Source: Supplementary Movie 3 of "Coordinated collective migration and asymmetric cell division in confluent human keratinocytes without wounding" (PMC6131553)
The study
The authors grow HaCaT cells, a human epidermal keratinocyte line, into confluent two-dimensional sheets with no wound edge, make them quiescent by withdrawing serum (generally 2-3 days), then give serum back and film how the cells behave.

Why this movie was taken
It tests the role of the epidermal growth factor receptor (EGFR) in the response to serum. All cells stably express mCherry-Histone H2B, which marks nuclei (shown in grey); cell outlines are not labelled. Four labelled panels, filmed simultaneously in a multiwell plate: Serum (top left), Starved, no serum added (top right), Serum + Lapatinib (bottom left) and Serum + Gefitinib (bottom right). Both drugs are EGFR inhibitors. Images were taken every 8 min; the movie shows one frame per 32 min, with the printed clock running from 0 to 1472 min (about 24.5 h). The related figure puts serum addition at time 0; whether the movie clock has exactly the same zero is not stated. No scale bar.

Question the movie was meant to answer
How do the nuclei in the sheet behave over about a day with serum, without serum, and with serum plus an EGFR inhibitor, and do the four conditions differ?

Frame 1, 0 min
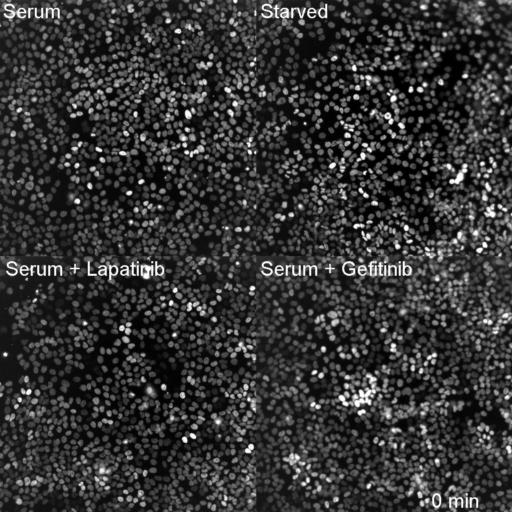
These HaCaT keratinocytes form a confluent epithelial sheet, each cell normally held to its neighbours by E-cadherin junctions and desmosomes and to the dish by integrins. Serum withdrawal should have pushed most of them out of the cell cycle, and crowding with no free edge gives them little reason to migrate. Serum restores growth factors and lipids such as LPA. In other epithelial cells these can activate EGFR directly or by releasing its membrane-tethered ligands, and EGFR then drives ERK and PI3K signalling toward division and motility. Gefitinib blocks the EGFR kinase and lapatinib blocks EGFR and HER2, so the experiment asks whether the sheet's response to serum needs that kinase activity.

At time 0 all four sheets look alike: closely packed, mostly smooth oval interphase nuclei with no obvious wave of mitosis, consistent with quiescence though not proof of it. Cells differ widely in H2B brightness, probably mostly through unequal reporter expression, although some small, very bright nuclei could be condensed. Density is patchy within every sheet, and the dark areas may hold spread cytoplasm or dim nuclei, so they need not be holes. One frame cannot show movement; the sheets' later displacement will be the test.

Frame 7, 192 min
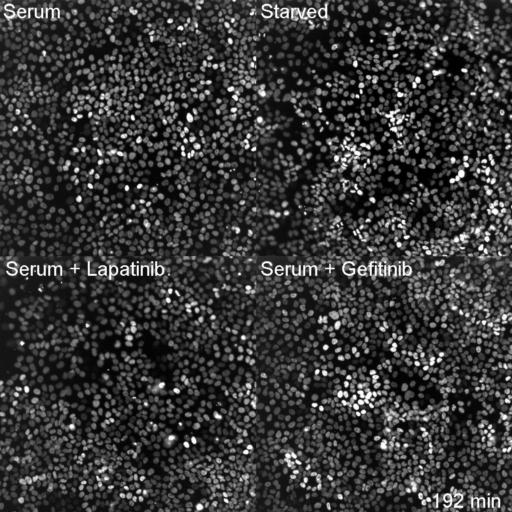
The unstimulated sheet is the most restless over these first three hours: without added serum, groups of starved keratinocytes draw together into tight foci. One group near the middle is compact by about 96 min and a second has condensed beside it by about 160 min, with nuclei packed closer and some squeezed narrow, while a smaller knot to the side forms and then loosens. Neighbours converging within an intact layer suggests local actomyosin contraction pulling through cell junctions, probably because tension or adhesion is uneven. Crowding and overlap, rather than new H2B, probably make these foci bright.

The serum-fed sheet shuffles locally and its nuclei become somewhat more evenly spaced, but recognisable bright groups stay near their starting places, so there is no sheet-wide flow yet. Both inhibitor-treated sheets also largely hold position, apart from a sparse patch opening beside the bright gefitinib cluster. Serum has therefore not yet produced an EGFR-dependent difference in displacement. A lag would fit the time needed for signalling, gene expression and adhesion remodelling.

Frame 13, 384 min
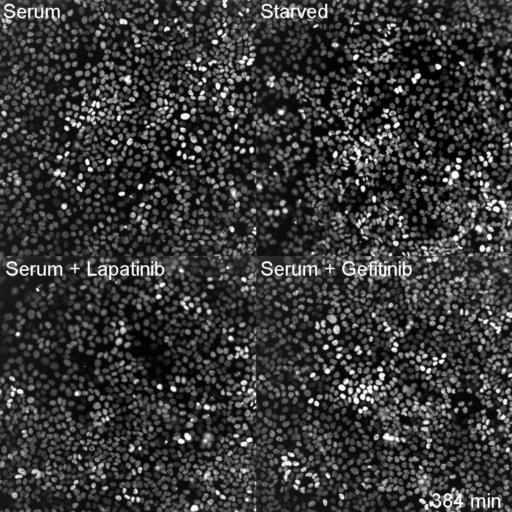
The serum-fed sheet is beginning to migrate collectively. Its nuclei speed up from about 0.15 to 0.5 nuclear diameter per half hour, and from about 290 min most step the same way, giving a shared shift of roughly one and a half diameters by 384 min. Cells on the leading side go furthest, while the large bright nucleus behind them has hardly moved, so the flow probably recruits cells progressively. In related experiments on serum-restimulated HaCaT sheets, dynamic actin-rich feet appear as displacement starts 5 to 8 h after serum (PMC9371707), so a lag of several hours is expected.

The starved sheet is relaxing. Its two tight foci loosen from about 224 min and spread into one broad, moderately dense patch with rounder nuclei, so that contraction was reversible; it may have been a spontaneous pulse or recovery from handling.

Lapatinib-treated cells drift about half a diameter the same way as one another, and gefitinib-treated cells refill the patch beside their cluster and otherwise hold position. This is the first hint that EGFR inhibition weakens the response.

A few cells divide: in the serum sheet a ring-like nucleus at 320 min becomes a parallel pair at 352 min, and a starved cell passes from bar to pair at 256 to 288 min. Such early, isolated divisions suggest that quiescence was incomplete.

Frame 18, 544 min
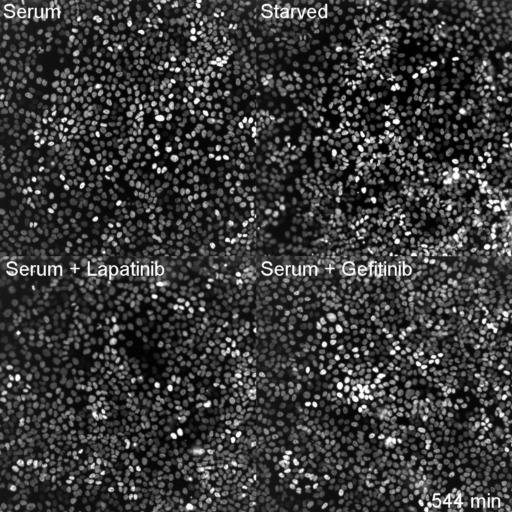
The serum-fed keratinocytes have turned their early drift into fast collective migration. Across 384 to 544 min the sheet moves four to five nuclear diameters, accelerating steadily from about 0.7 to just over one diameter per half hour, and bright groups largely keep their neighbours. The large bright nucleus joins late, picks up speed over about two hours and then keeps pace, as if cells are recruited by those already moving. Headings still fan, with cells lower in the field veering more downward. The sheet probably flows because cells align their front-rear polarity and pull on one another through cadherin junctions, with Rac-driven lamellipodia extending beneath neighbours, although outlines are unlabelled. Single divisions occur within the moving layer, such as a clear parallel pair at 480 min.

Starved cells still pull together and relax locally, with one new knot forming and no strong shared direction. Gefitinib-treated groups mostly stay in place. Lapatinib-treated cells creep just under one diameter, largely together but along a different heading from the serum sheet, while their sparse patch stays widened. Unequal motion in wells filmed together argues against stage drift and suggests that fast flow needs EGFR kinase activity, probably through ERK or PI3K.

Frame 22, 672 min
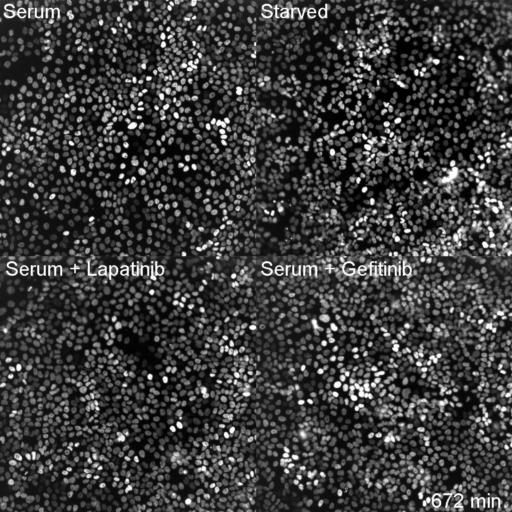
The serum-fed keratinocytes reach the fastest part of their collective migration so far. The large bright nucleus advances about 1.2 to 1.4 nuclear diameters every half hour, five in all, and speed levels off from about 576 min. Bright groups travel with it and mostly keep their neighbours, although one reshapes into a hook. The heading fans less than before, with cells lower in the field veering slightly more downward, so the sheet deforms like a cohesive fluid rather than sliding as a rigid raft. Lasting polarity and force transmission across junctions, continually renewed by EGFR signalling, would probably explain this persistence.

Starved cells again contract locally: their newer knot tightens, while surrounding nuclei stay near their places. Lapatinib-treated cells creep about one diameter, nearly all on one heading that diverges clearly from the serum sheet's, and partly close their sparse patch; gefitinib-treated groups hardly travel. Coordination can therefore survive lapatinib, but at about a quarter or less of the serum sheet's speed, so EGFR inhibition seems to limit the strength of the flow rather than abolish alignment. Incomplete inhibition, toxicity or HER2 effects are not excluded. No mitotic wave is evident, so division is unlikely to drive the serum flow.

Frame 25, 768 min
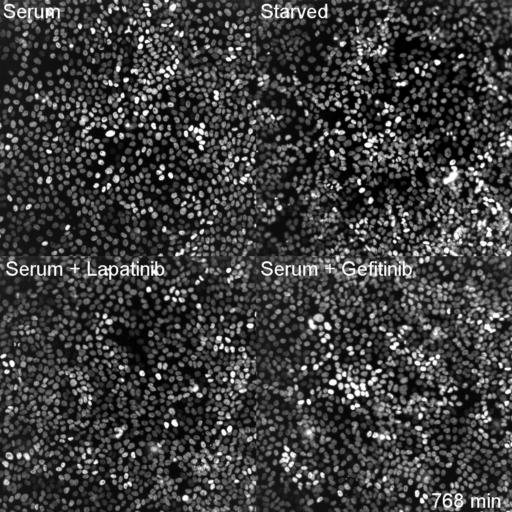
The serum-fed sheet sustains its collective flow at close to top speed. The large bright nucleus again advances about four nuclear diameters, at almost constant speed, while its own heading steepens slightly downward. Separate bright groups above, below and ahead of it cover similar distances, and both the small foursome and the hooked group keep their members, so little neighbour exchange accompanies the motion. The mild fanning persists, with cells higher in the field heading flatter than those below. Neighbours probably keep aligning their polarity through junctional pulling, which would sustain flow without a free edge. The dim zone ahead of the large nucleus travels with it, so it is probably spread cytoplasm, perhaps of a polyploid cell, rather than a fixed hole.

Starved cells hardly move apart from local rearrangement around a stationary bright knot. Lapatinib-treated nuclei creep about one diameter, almost all in one direction, and are briefly at their fastest near 704 to 736 min, about a third of the serum sheet's speed. Gefitinib-treated nuclei move only about a third as far. Weak but coordinated motility therefore survives lapatinib, whereas fast flow does not. No mitotic wave is evident.

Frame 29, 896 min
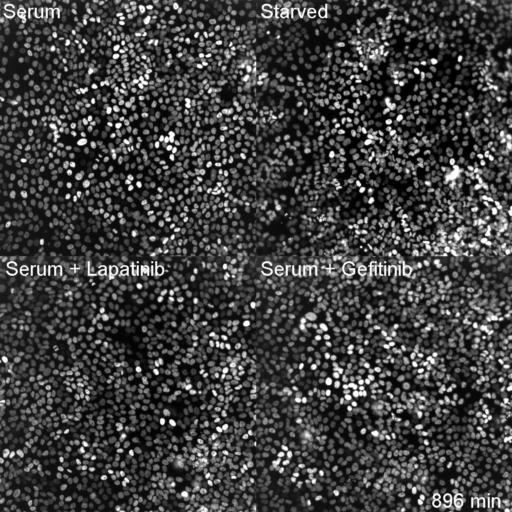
The serum-fed keratinocytes keep migrating together with almost no slowing. The large bright nucleus travels about another five nuclear diameters in nearly equal steps, and the foursome and hooked group go as far with their members together. The fanning has nearly gone: upper, middle and lower cells now share almost the same heading, as expected if neighbours keep aligning their polarity. A sparse patch enters from the trailing side and moves with its neighbours, as if embedded in the layer.

Scattered divisions continue. Behind the large nucleus, a thin bright bar at 864 min is followed by two parallel bars at 896 min, consistent with metaphase then anaphase. Such isolated divisions could be cells brought through the cycle by serum or cells that never fully stopped; they are too few and too local to power a sheet-wide flow.

Starved cells loosen their central crowd while an upper knot tightens, so contraction stays local. Lapatinib-treated nuclei still creep about one diameter together, on a heading more than 50 degrees from the serum sheet's, and gefitinib-treated nuclei move about half as far, so EGFR inhibition leaves weak, partly coordinated motility.

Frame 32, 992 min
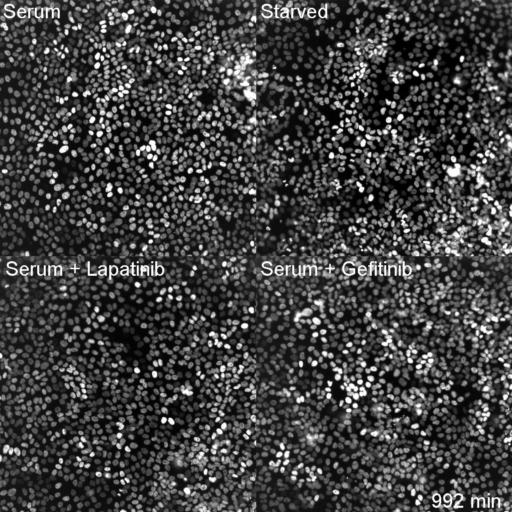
The serum-fed keratinocytes are still migrating as a connected sheet at much the same pace, and the whole layer is turning slightly downward. The large bright nucleus advances just over three nuclear diameters in 96 min, with at most a slight easing. The hooked group and foursome travel slightly farther, mostly with the same members. Cells from top to bottom turn by a similar amount, so the change of heading is shared, as expected when neighbours stay coupled. A sparse patch moves alongside them, so the gap is carried within the layer. A bright, blurred crowd also enters from the trailing side; it is probably a piled-up, overlapping region swept along by its neighbours.

The parallel bars seen at 896 min are gone by 928 min, as expected if the daughters' chromatin decondensed, and another possible anaphase pair appears briefly near the lower edge. Division remains scattered.

Starved cells rearrange locally: nuclei gather below the upper knot while neighbouring patches thin, and the brightest knot stays put. Lapatinib-treated nuclei have slowed to less than half a diameter. Gefitinib-treated cells likewise stay near their places, although a small gap opens beside their bright cluster, probably through local contraction. Fast flow is still seen only with serum and uninhibited EGFR.

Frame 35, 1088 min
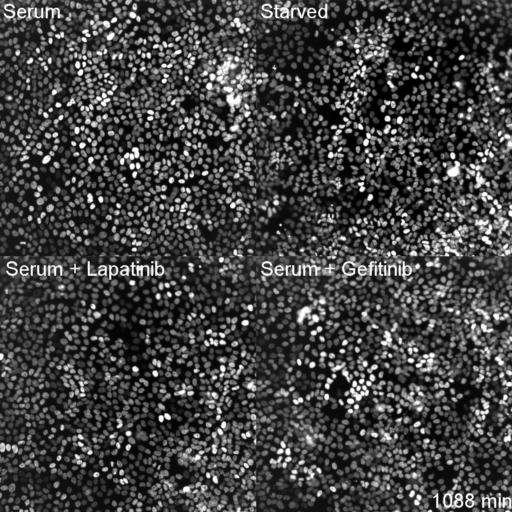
The serum-fed keratinocytes keep flowing as one connected layer, now at a steady pace slightly below their earlier peak. The large bright nucleus covers about three nuclear diameters in three nearly equal steps, and the bright clusters, sparse patch and piled-up region travel a similar distance in nearly the same direction. Since crowded and thin regions move together, traction is probably spread across many cells and balanced through junctions. The slowing could reflect declining growth-factor signalling or increased crowding, which nuclei alone cannot separate. Only scattered, bar-like nuclei suggest mitosis.

Gefitinib-treated cells pull together locally: the bright cluster compacts as the gap beside it widens, and an elongated bright group rounds into a clump. Their contractile machinery therefore still works without sustained flow. Lapatinib-treated nuclei mostly stay within a diameter of their places. Starved cells loosen a small upper knot while the brightest stays put, so contraction and relaxation persist without shared direction.

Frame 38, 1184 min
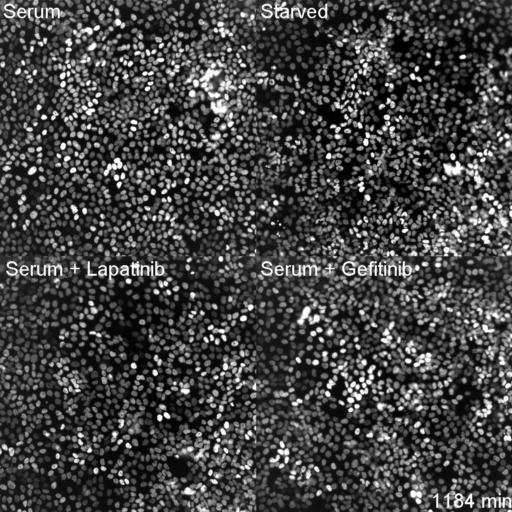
The serum-fed keratinocytes are still flowing as one connected layer at almost the same pace, and much of the sheet is swinging a little further downward. The large bright nucleus and the compact bright cluster each travel about three nuclear diameters, in nearly equal steps, with the cluster's members largely together. The middle of the sheet has turned most, while the piled-up region and the small gap near it follow a flatter path, so the sheet is shearing gently, probably because cells align with their neighbours more strongly than with distant cells. The piled-up region reshapes around a dim centre as it is carried along, consistent with internal tension. No mitotic wave appears.

Gefitinib-treated cells relax: their bright cluster loosens and nuclei partly refill the gap beside it, so that contraction was reversible. Lapatinib-treated cells instead widen a gap beside a crowded group until it is round and empty, as if the cells around it are pulling away, while most nuclei creep less than a diameter. Starved cells gather locally near the centre around a stationary brightest knot. Local tension thus persists without serum or EGFR activity, whereas sustained fast flow still does not.

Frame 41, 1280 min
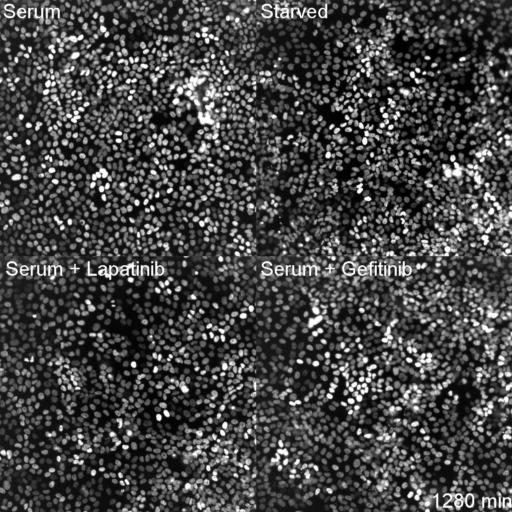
The serum-fed keratinocytes keep flowing as one connected layer, by just under three nuclear diameters in 96 min, so the sheet is sustained close to its recent pace. The large bright nucleus, the compact bright cluster and the piled-up region travel similar distances, and the cluster keeps its members. The piled-up region now heads more downward than before, bringing it closer to its neighbours' direction, probably through continuing junctional alignment. Small gaps beside it widen while moving with the layer, suggesting that uneven tension deforms the sheet without breaking the flow. No mitotic wave appears.

Lapatinib-treated cells partly close their rounded gap: it shrinks by nearly half as the crowded group beside it spreads inward, but a narrower opening remains at 1280 min. That fits partly released contractile tension or cells spreading into the space. Most other nuclei there hardly move. Gefitinib-treated cells widen a different gap, and one small bright group shifts about a diameter while the main cluster stays put. Starved cells loosen their upper central crowd, and the brightest knot remains in place. Local mechanics thus stay active without sustained flow.

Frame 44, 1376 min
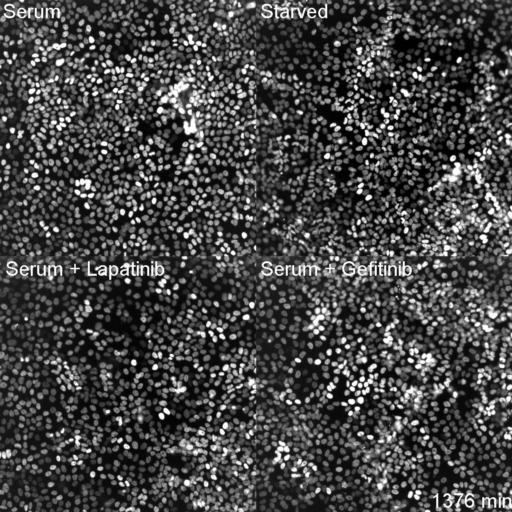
The serum-fed keratinocytes are still migrating as one connected layer, but the stream is now bending from front to rear. The compact bright cluster, the piled-up region and its neighbouring gap each travel about two and a half to three nuclear diameters. Upper and lower cells now share much the same heading, and the cluster has flattened its path until it matches the piled-up region's, whereas cells on the leading side head flatter than those following behind. Alignment therefore seems to hold between neighbours while direction changes gradually across the sheet, as expected if junctional pulling acts locally. The cluster bends into a tighter arc but keeps most members, so local strain does not require much neighbour exchange. No mitotic wave appears.

Starved cells contract locally again: nuclei narrow and line up around the stationary brightest knot, as though pulled toward it, while another crowd gathers near the lower edge. Gefitinib-treated cells instead relax, with a tight bright clump separating into distinct nuclei and the newer gap partly refilling, while the main cluster stays put. Most lapatinib-treated nuclei hold position. Reversible contraction thus continues without EGFR activity, and only the uninhibited serum-fed sheet turns motility into sustained, fast displacement.

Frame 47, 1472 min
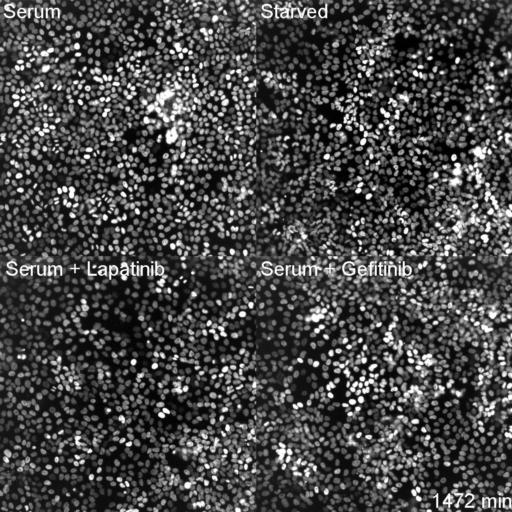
The serum-fed keratinocytes end the day still migrating as one connected layer, and more of them now appear to be dividing. The compact bright cluster and the piled-up region travel about three nuclear diameters at a similar slant, and the piled-up region stays together while its lower tip rounds up. Thin bars and parallel pairs, scarce at 1376 min, are scattered through the sheet by 1472 min, with a radial group beside the bright cluster. The pairs fit metaphase and anaphase in cells that left quiescence after serum, since about a day is a plausible time from re-entry to mitosis; the radial group could instead be nuclei squeezed by local contraction. Either way, flow began many hours earlier.

Starved cells loosen the crowd around their brightest knot while narrow nuclei converge near the lower edge. Lapatinib-treated cells relax one elongated group, and gefitinib-treated cells tighten a small bright clump, but most nuclei in both hold position. Sustained flow therefore appears only with serum and active EGFR, whereas local contractility needs neither.

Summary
Confluent keratinocytes are coupled through junctions, so the traction each cell exerts can be shared across the sheet. Serum probably activates EGFR and its downstream pathways, letting cells polarise, crawl and align with neighbours without a free edge. Outlines, forces and signalling are not visible here.

All four sheets start alike at 0 min. Serum-fed cells only shuffle for about four hours, then begin to drift together from about 290 min and accelerate steadily to a plateau near 576 min. Landmarks then cover about four nuclear diameters per 96 min, easing to just under three by the end, with groups largely keeping their members. The whole sheet gradually turns, and gaps and a piled-up region travel within it. Isolated divisions appear from about 288 min, in every sheet at some point, and become commoner in the serum sheet at 1472 min.

Starved cells contract and relax around local foci, most strongly in the first hours, and then become the quietest sheet. Lapatinib-treated cells creep slowly but together; gefitinib-treated cells move less. Both also rearrange locally.

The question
The conditions differ. Serum turns an almost stationary sheet into sustained, long-range collective migration, with an average displacement of roughly 36 nuclear diameters over the day. Starved and gefitinib-treated sheets shift by about two or less. The lapatinib sheet shifts about six, fastest near 704 to 736 min at about a third of the serum speed.

The movie answers the descriptive question clearly: compare 0 with 384, then 544, 896, 1184 and 1472 min. It answers the EGFR question partly. Two inhibitors agreeing supports a need for EGFR kinase activity in fast flow, and gefitinib also stopped migration in a later study of such sheets (PMC9371707). But there is one field per condition here and no signalling or toxicity readout.

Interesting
Starved cells form tight foci that later relax, as between 160 and 384 min, and inhibitor-treated cells do so too. The sheet may have EGFR-independent contractile pulses. I am confident of the convergence, less so of its cause, because another starved sheet filmed in this study was much quieter in its first hours. In related sheets serum amplifies contractile sites that already exist in quiescence (PMC9371707), so these foci might be part of that prestress. Myosin imaging, blebbistatin or ROCK inhibition, and traction microscopy would test it.

Lapatinib-treated cells creep almost as one sheet (544 to 768 min), sharing part of the serum sheet's heading but diverging from it by about 50 to 90 degrees. Polarity alignment may therefore need less EGFR activity than speed does. Alternatives are incomplete inhibition, EGFR-independent motility or a pull set by position in the well. I am confident of the coordinated creep and unsure of its cause. Dose series with phospho-EGFR measurements, and velocity maps of whole wells, would separate these.

Isolated divisions overlap the start of flow and also occur without serum or with EGFR inhibited, whereas the rise near 1472 min comes about 20 hours later. The early ones may be cells that never became fully quiescent, and the late ones cells re-entering the cycle; in related sheets divisions surge 24 to 30 h after serum (PMC9371707). I am confident of the clearest early pairs, less of how large the late rise is. FUCCI reporters and a longer movie would distinguish them, and blocking S phase would test whether flow needs division.

